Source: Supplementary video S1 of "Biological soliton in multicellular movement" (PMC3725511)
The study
The authors grow Dictyostelium amoebae on agar plates with bacteria (Klebsiella aerogenes) as food, let the food run out, and film how the population behaves during starvation. They compare the parental wild-type strain with mutants that lack chemotaxis and with mutants in cAMP signalling.

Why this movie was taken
It is the wild-type reference for the mutant movies. The strain is XP55, the parent of the non-chemotactic mutants, with no treatment stated. Cells are on 1/3 SM agar at 21°C, filmed with a digital stereoscopic microscope at low magnification. There is no fluorescent marker; the blue tint carries no information about the cells, and relief appears as light and shade. Single panel. The recording covers 24 h after exhaustion of the bacteria, compressed to 28 s (281 frames, so roughly 5 min per frame if evenly spaced). No clock or scale bar is visible in the first and last frames.

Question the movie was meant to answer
After the food runs out, how does a population of wild-type cells change in arrangement and form over time?

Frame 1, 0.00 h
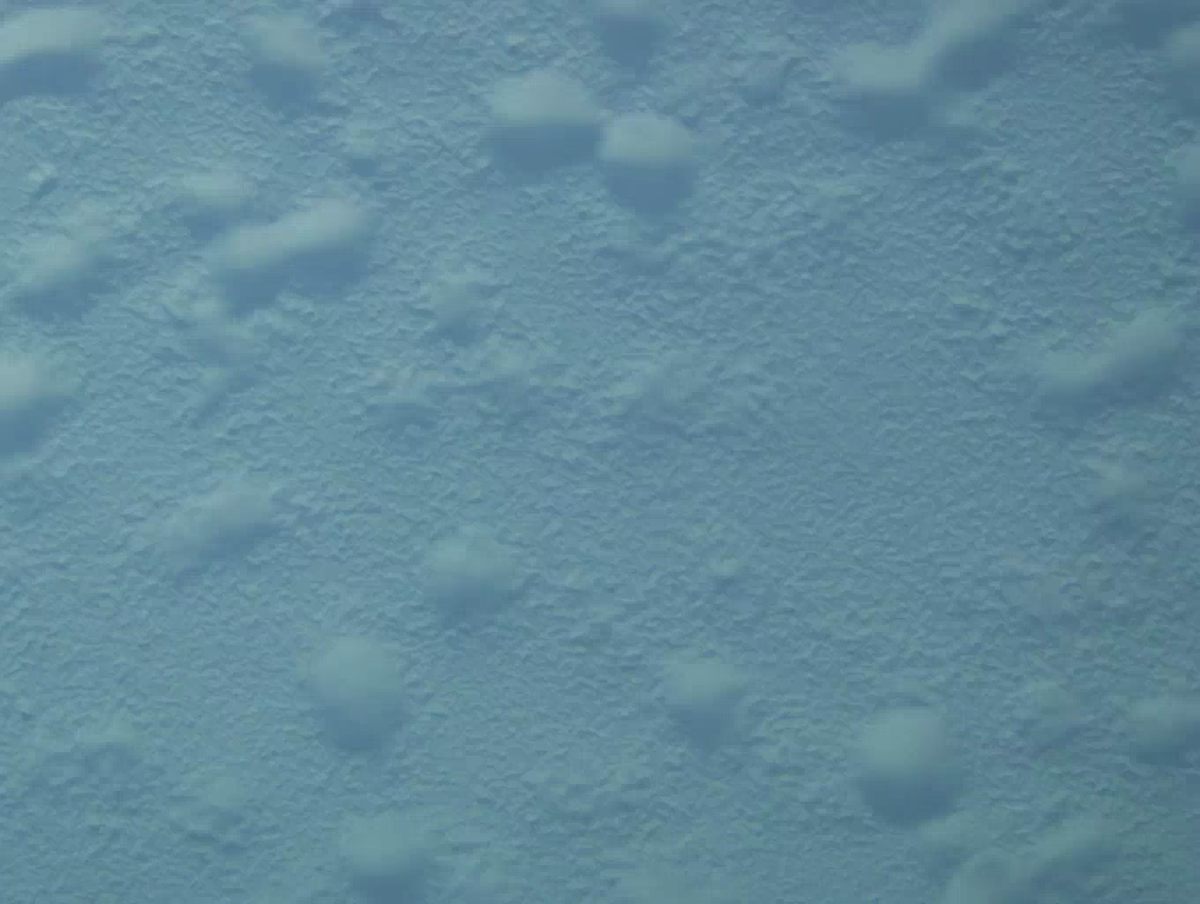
These Dictyostelium amoebae live as single cells, each crawling by actin-driven pseudopods and engulfing Klebsiella by phagocytosis. Once the bacteria run out, starvation halts growth and switches on developmental genes. From other work, some cells then secrete pulses of cAMP; neighbours sense them through the receptor cAR1, move toward the source, and make and release more cAMP, so waves spread outward while cells gather inward. Head-to-tail adhesion usually organises them into streams that feed mounds, and each mound can become a tipped finger, a migrating slug or a fruiting body of spores on a stalk. The movie asks how this wild-type parent, XP55, carries out that sequence, as a reference for mutants lacking chemotaxis or cAMP signalling.

At this moment the population is still spread out. The amoebae form a nearly continuous carpet whose fine, pebbled relief runs across the agar, with no streams, cleared territories or tipped structures. The scattered smooth, rounded or elongated swellings rise above this layer; they are probably thick patches of cells or leftover bacteria, though early heaps of amoebae cannot be excluded. Without radiating streams around them, I would not call them aggregation centres. A still frame cannot show whether cAMP signalling has begun.

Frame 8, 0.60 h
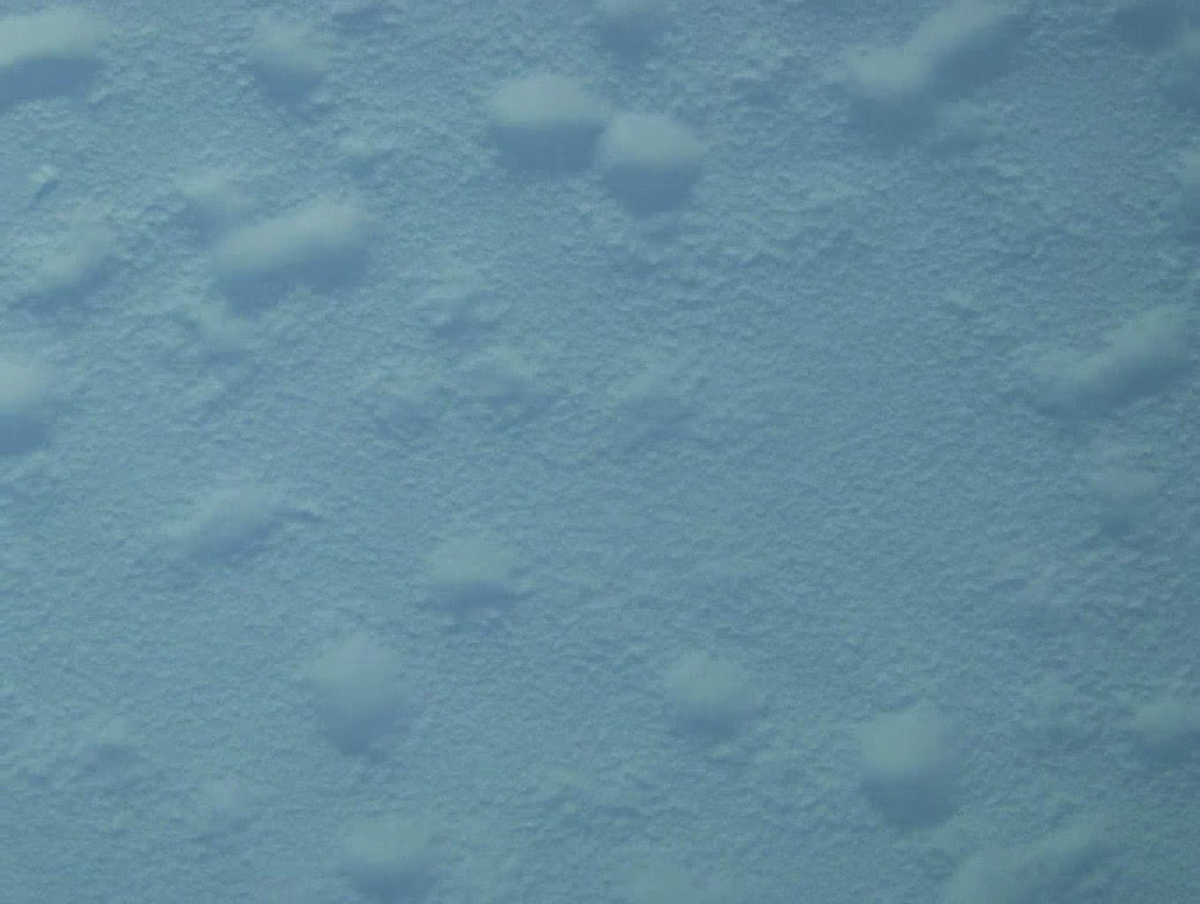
The amoebae are still rearranging locally and have not begun to gather. Over about 35 minutes the carpet's coarser relief softens by roughly 10% in several areas and not at all in others, as expected if crawling cells are spreading unevenly through the layer and clearing the last bacteria between them. Most of the apparent switch from pebbling to fine grain comes from the video encoding and should not be read as cell behaviour.

The swellings stay in place and draw in no streams. Several lose their smooth outline, and their rims become ragged and merge into the granular layer. This favours leftover bacterial patches being grazed from the edge by phagocytosing amoebae over early aggregates, which should grow by recruiting neighbours; cells dispersing from a heap could look similar.

If so, food has not run out everywhere, and cells beside these patches probably starve later than those in the open carpet. No travelling bands show coordinated movement to cAMP, but frames about five minutes apart could miss weak early pulses.

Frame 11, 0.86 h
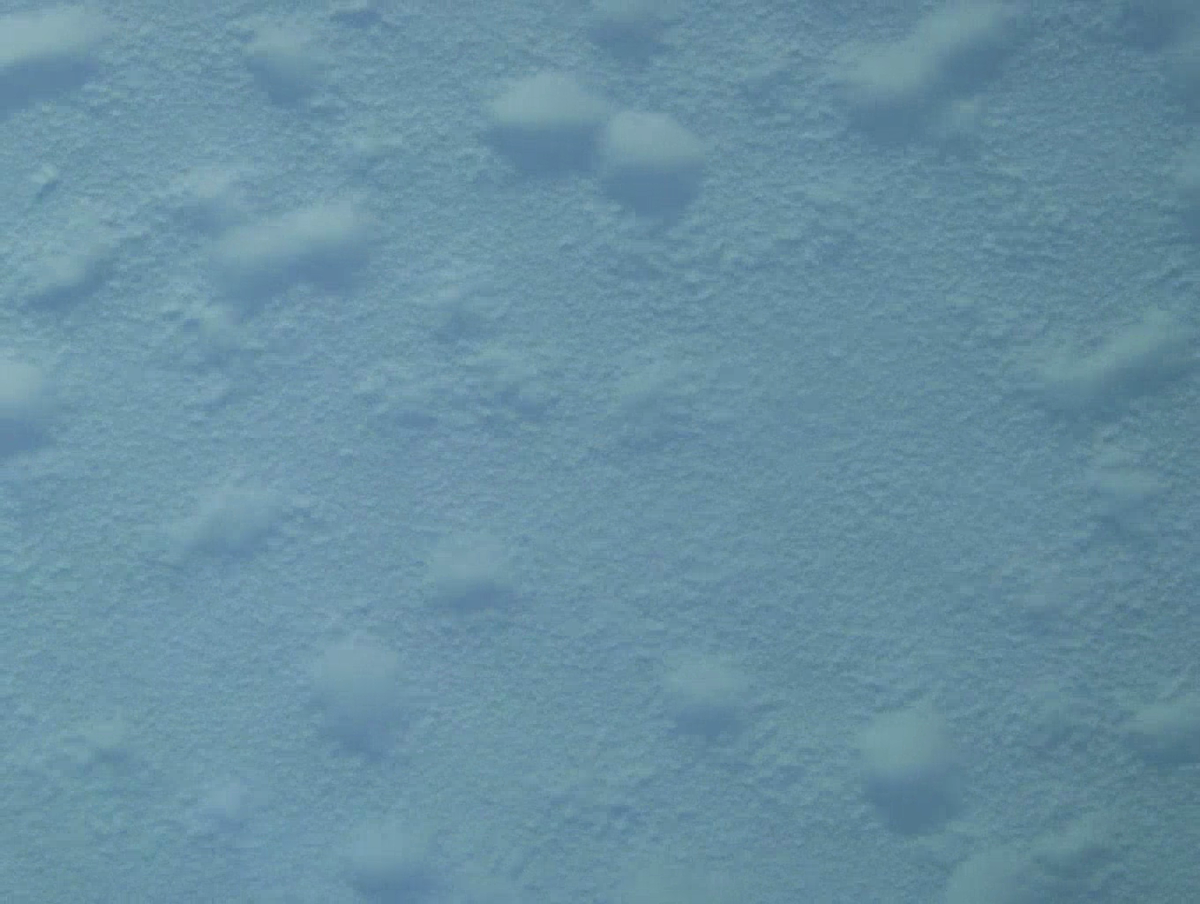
The amoebae remain dispersed, and over these 15 minutes the population does not visibly reorganise. The carpet stays continuous and finely grained. The swellings keep their places, with the paired ones still smooth and a few others at most slightly more ragged at the rim. That is compatible with slow grazing of leftover bacteria but adds little to the case for it.

The stillness at this scale does not mean the cells are idle. In other work, starving Dictyostelium needs several hours to build up cAR1, adenylyl cyclase and the other parts of the cAMP relay before it can aggregate. These cells are probably in that preparatory phase, crawling individually without a shared direction, though neither gene expression nor single-cell paths can be read here.

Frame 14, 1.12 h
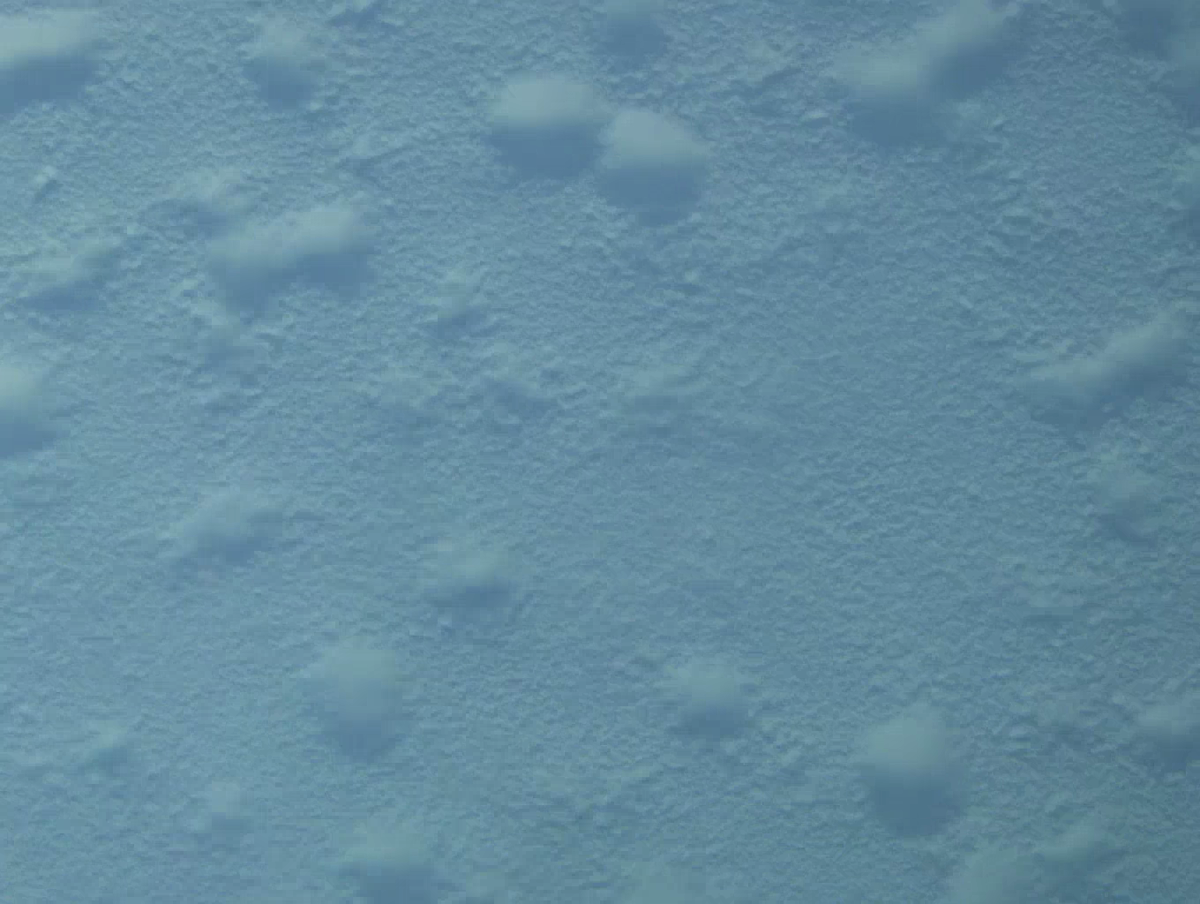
Most of the amoebae have still not begun to gather, but one patch of carpet may be starting to. Beside the middle of the field the relief is by now about 20% rougher than at the start, while other stretches of carpet are unchanged or smoother, so cells there are probably drawing into small local clumps. The change is faint, and without streams or cleared ground it does not yet prove aggregation. The carpet-wide flicker between sharper and softer relief follows the video encoding and says nothing about the cells.

The swellings hold their positions and approximate sizes. If they were active aggregation centres they should be recruiting neighbours, so this weakly favours inert patches of food or piled cells, while any grazing is too slow to see over this interval.

In other work, Dictyostelium cells also gauge their density against the remaining bacteria through secreted factors such as PSF and CMF before they commit to aggregation. A carpet this crowded probably meets the density requirement, leaving residual food and the time needed to build the cAMP relay as likelier limits.

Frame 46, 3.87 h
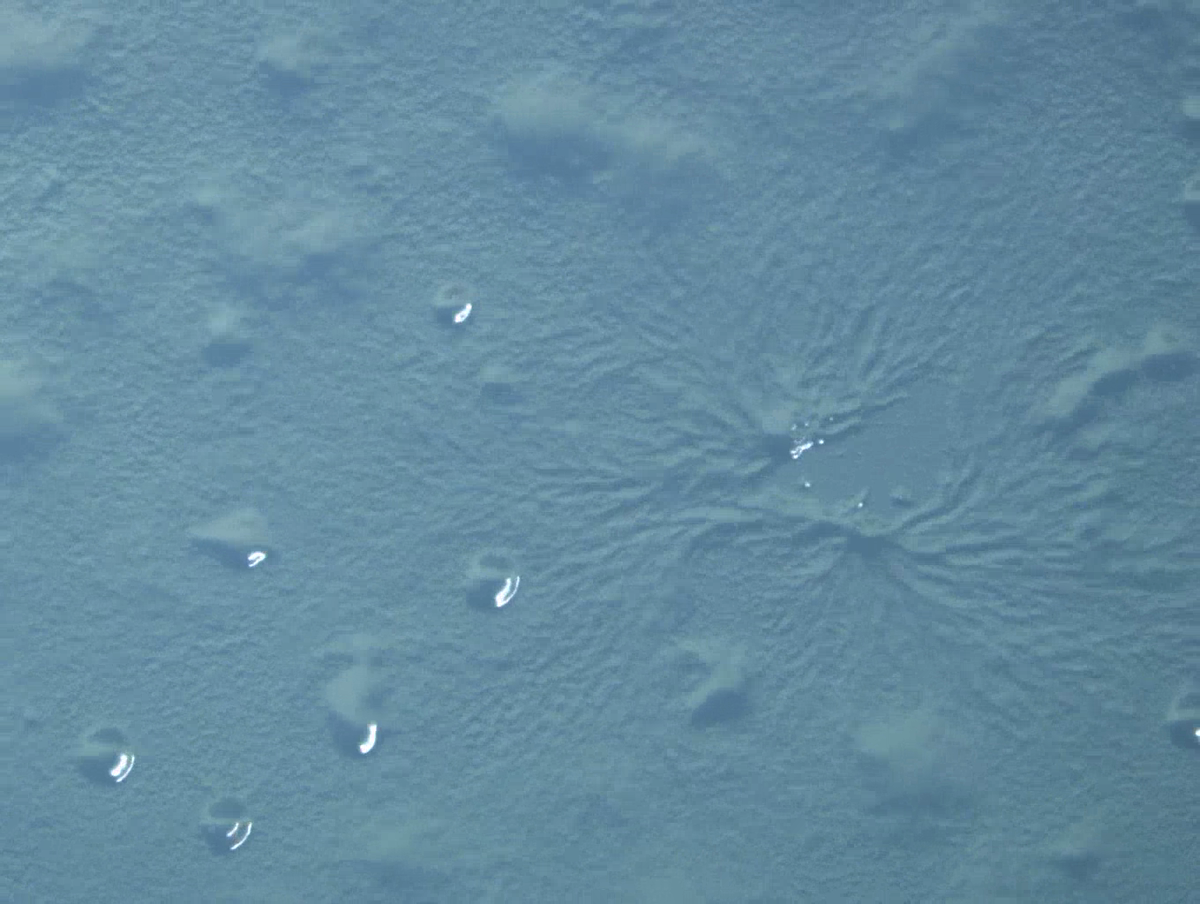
The amoebae have switched from dispersed crawling to aggregation. Beside the middle of the field, the roughening that was faint at about 1.1 h strengthens steadily, is plain by about 1.7–2 h and breaks into short ridges by about 2.5–3 h. By 3.87 h these are long branching streams converging on two neighbouring centres, with smooth, largely cleared ground between them. Stream formation spreads outward into the carpet while cells evidently collect inward, as expected if relayed cAMP recruits successive neighbours and head-to-tail adhesion holds them in files. The waves themselves are not visible. The paired centres may reflect two pacemakers or a split rotating wave.

Several smaller swellings meanwhile contract in place into compact, rounded mounds without obvious streams. Their glints indicate smooth surfaces, perhaps from tighter adhesion and an early slime sheath. I was therefore probably wrong to favour inert food patches for these: they look like local heaps of amoebae. The large paired swellings instead flatten, so dispersal or grazing remains possible there, and the carpet around them still lags.

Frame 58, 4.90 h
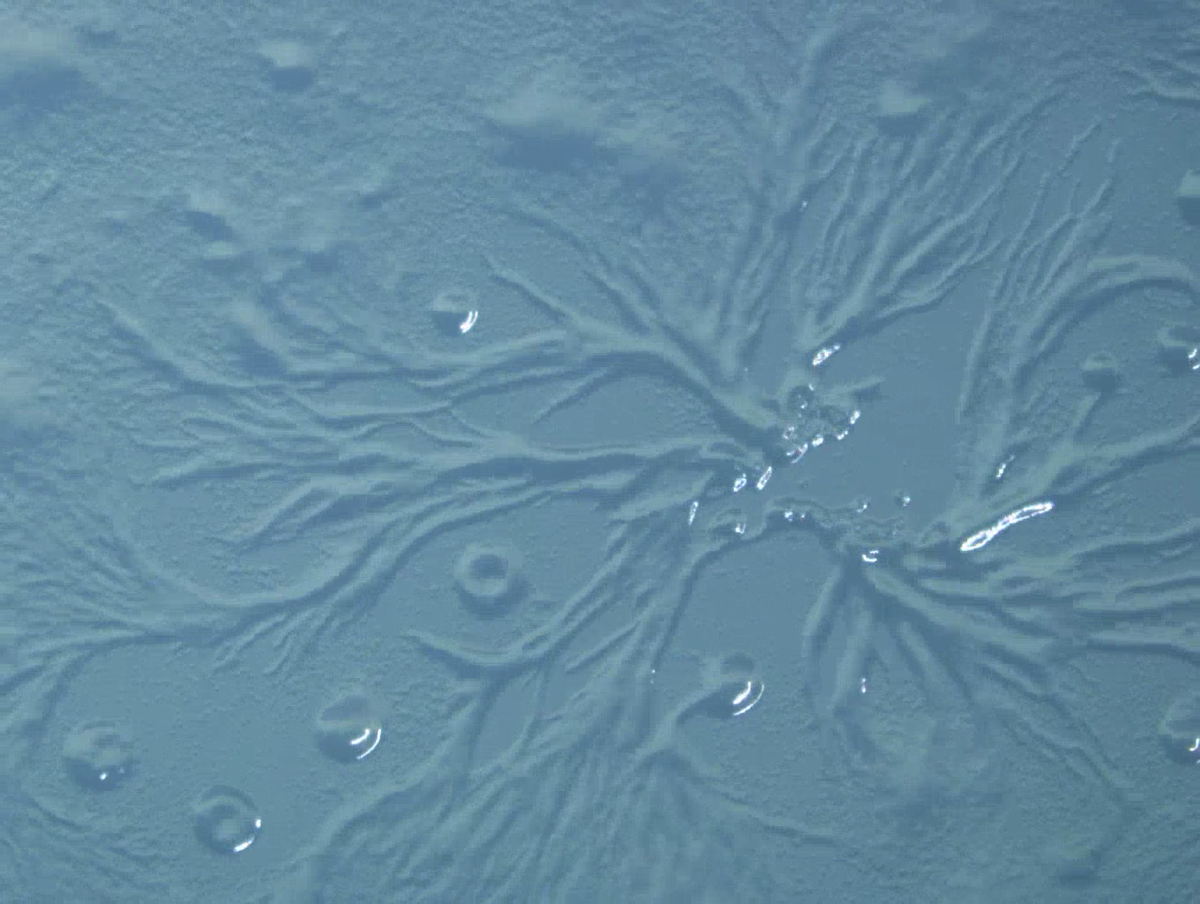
The amoebae are now in full streaming aggregation, and recruitment has spread across most of the field. Stream formation advances outward, reaching the far side of the carpet by about 4.4 h, while fine ridges fuse into fewer, thicker trunks and the ground between them clears. This fits relayed cAMP: crowded files probably become stronger local sources, drawing in side files that adhesion then holds together. The carpet farthest from the centres, around the large swellings, still lags.

The trunks do not merge into one mound. Their inner ends break into small rounded clumps around a bare patch, perhaps the start of the size control attributed to counting factor in other work.

One compact heap flattens after 3.87 h and is lost among streams by 4.4 h, supporting my correction that such swellings contain amoebae. Other mounds persist, and one gains a feeding stream, so they probably compete as signalling centres. Several look dimpled or ring-shaped; rotating cells could explain this, but no rotation is resolved.

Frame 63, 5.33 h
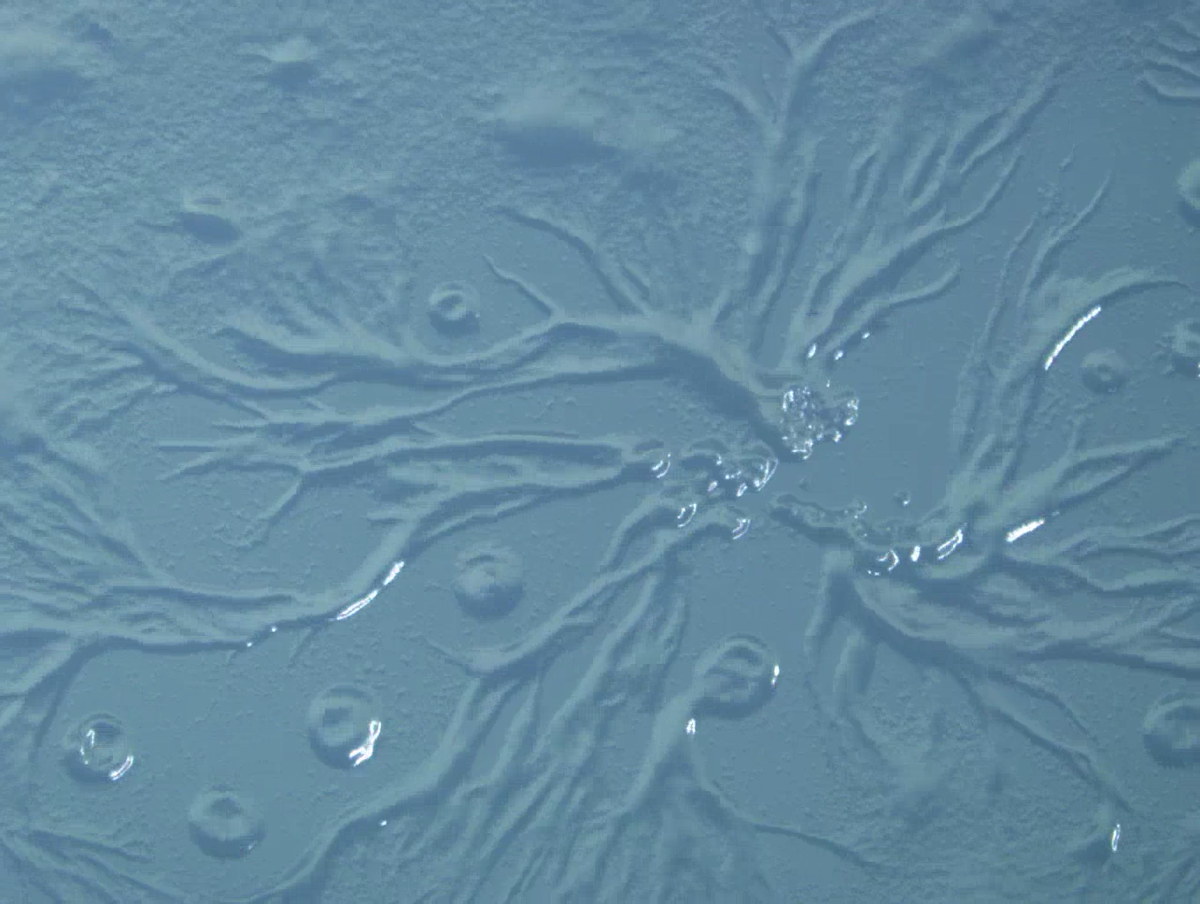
The amoebae keep streaming inward while the oldest parts of the streams divide into separate groups. Fine neighbouring files merge into thicker branches, and several outer branch tips shorten or disappear as cells drain toward the trunks, leaving wider bare ground. At the inner ends, one cluster packs into a tight rosette of small mounds, and rounded clumps now form farther back along the adjoining trunks. Breakup thus spreads outward from the oldest ends, probably because cells round up into local groups as adhesion and motility shift. Counting factor could influence this, but the images cannot test it.

Recruitment also reaches into the lagging carpet, where new ridges form. One swelling among the streams vanishes by about 5.2 h, its cells probably drawn in. The stream-fed mound broadens, consistent with recruitment, though some flattening is possible. Other isolated mounds remain dimpled or lumpy; none has a clear tip.

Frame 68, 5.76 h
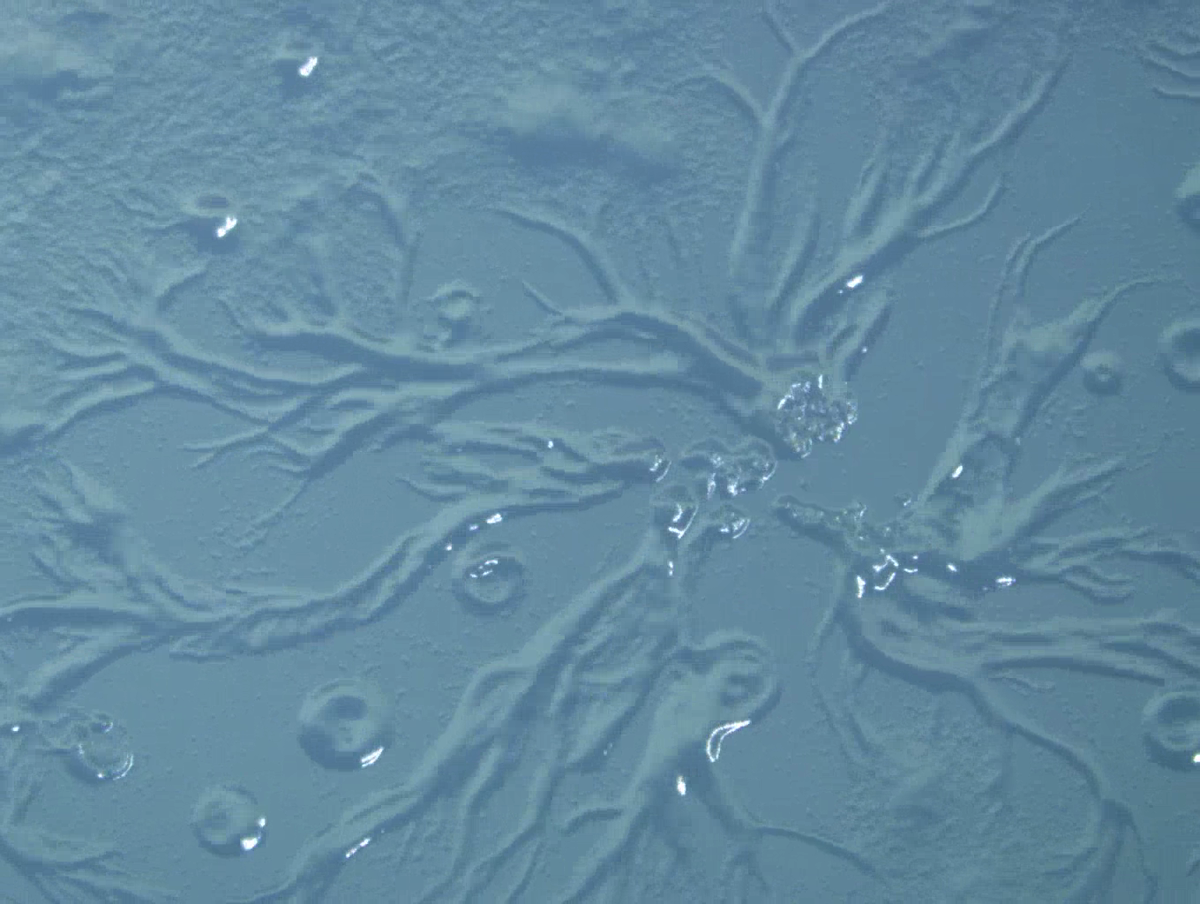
The amoebae continue to stream inward, but the streams are changing their connections as well as draining. One long trunk on the side facing the lagging carpet separates partway along: its outer branches join the neighbouring trunk, while its inner length frays into short strands ending at the rounded clumps. Cells are probably turning toward the stronger nearby cAMP source, with adhesion fixing the new route; tension within the stream could also break it.

The stream-fed mound swells further, its feeder becomes a broad trunk, and by 5.76 h it also touches an adjacent stream, so it is probably competing successfully for cells. A small mound beside the upper trunk loses its outline, perhaps as its cells are drawn in. Other isolated mounds become clearer rings, still without tips.

In the lagging carpet, two swellings gain sharp glints and more ridges appear nearby, suggesting that smooth mounds are compacting there. The central rosette stays in place, so arrival there has not yet produced one large mound.

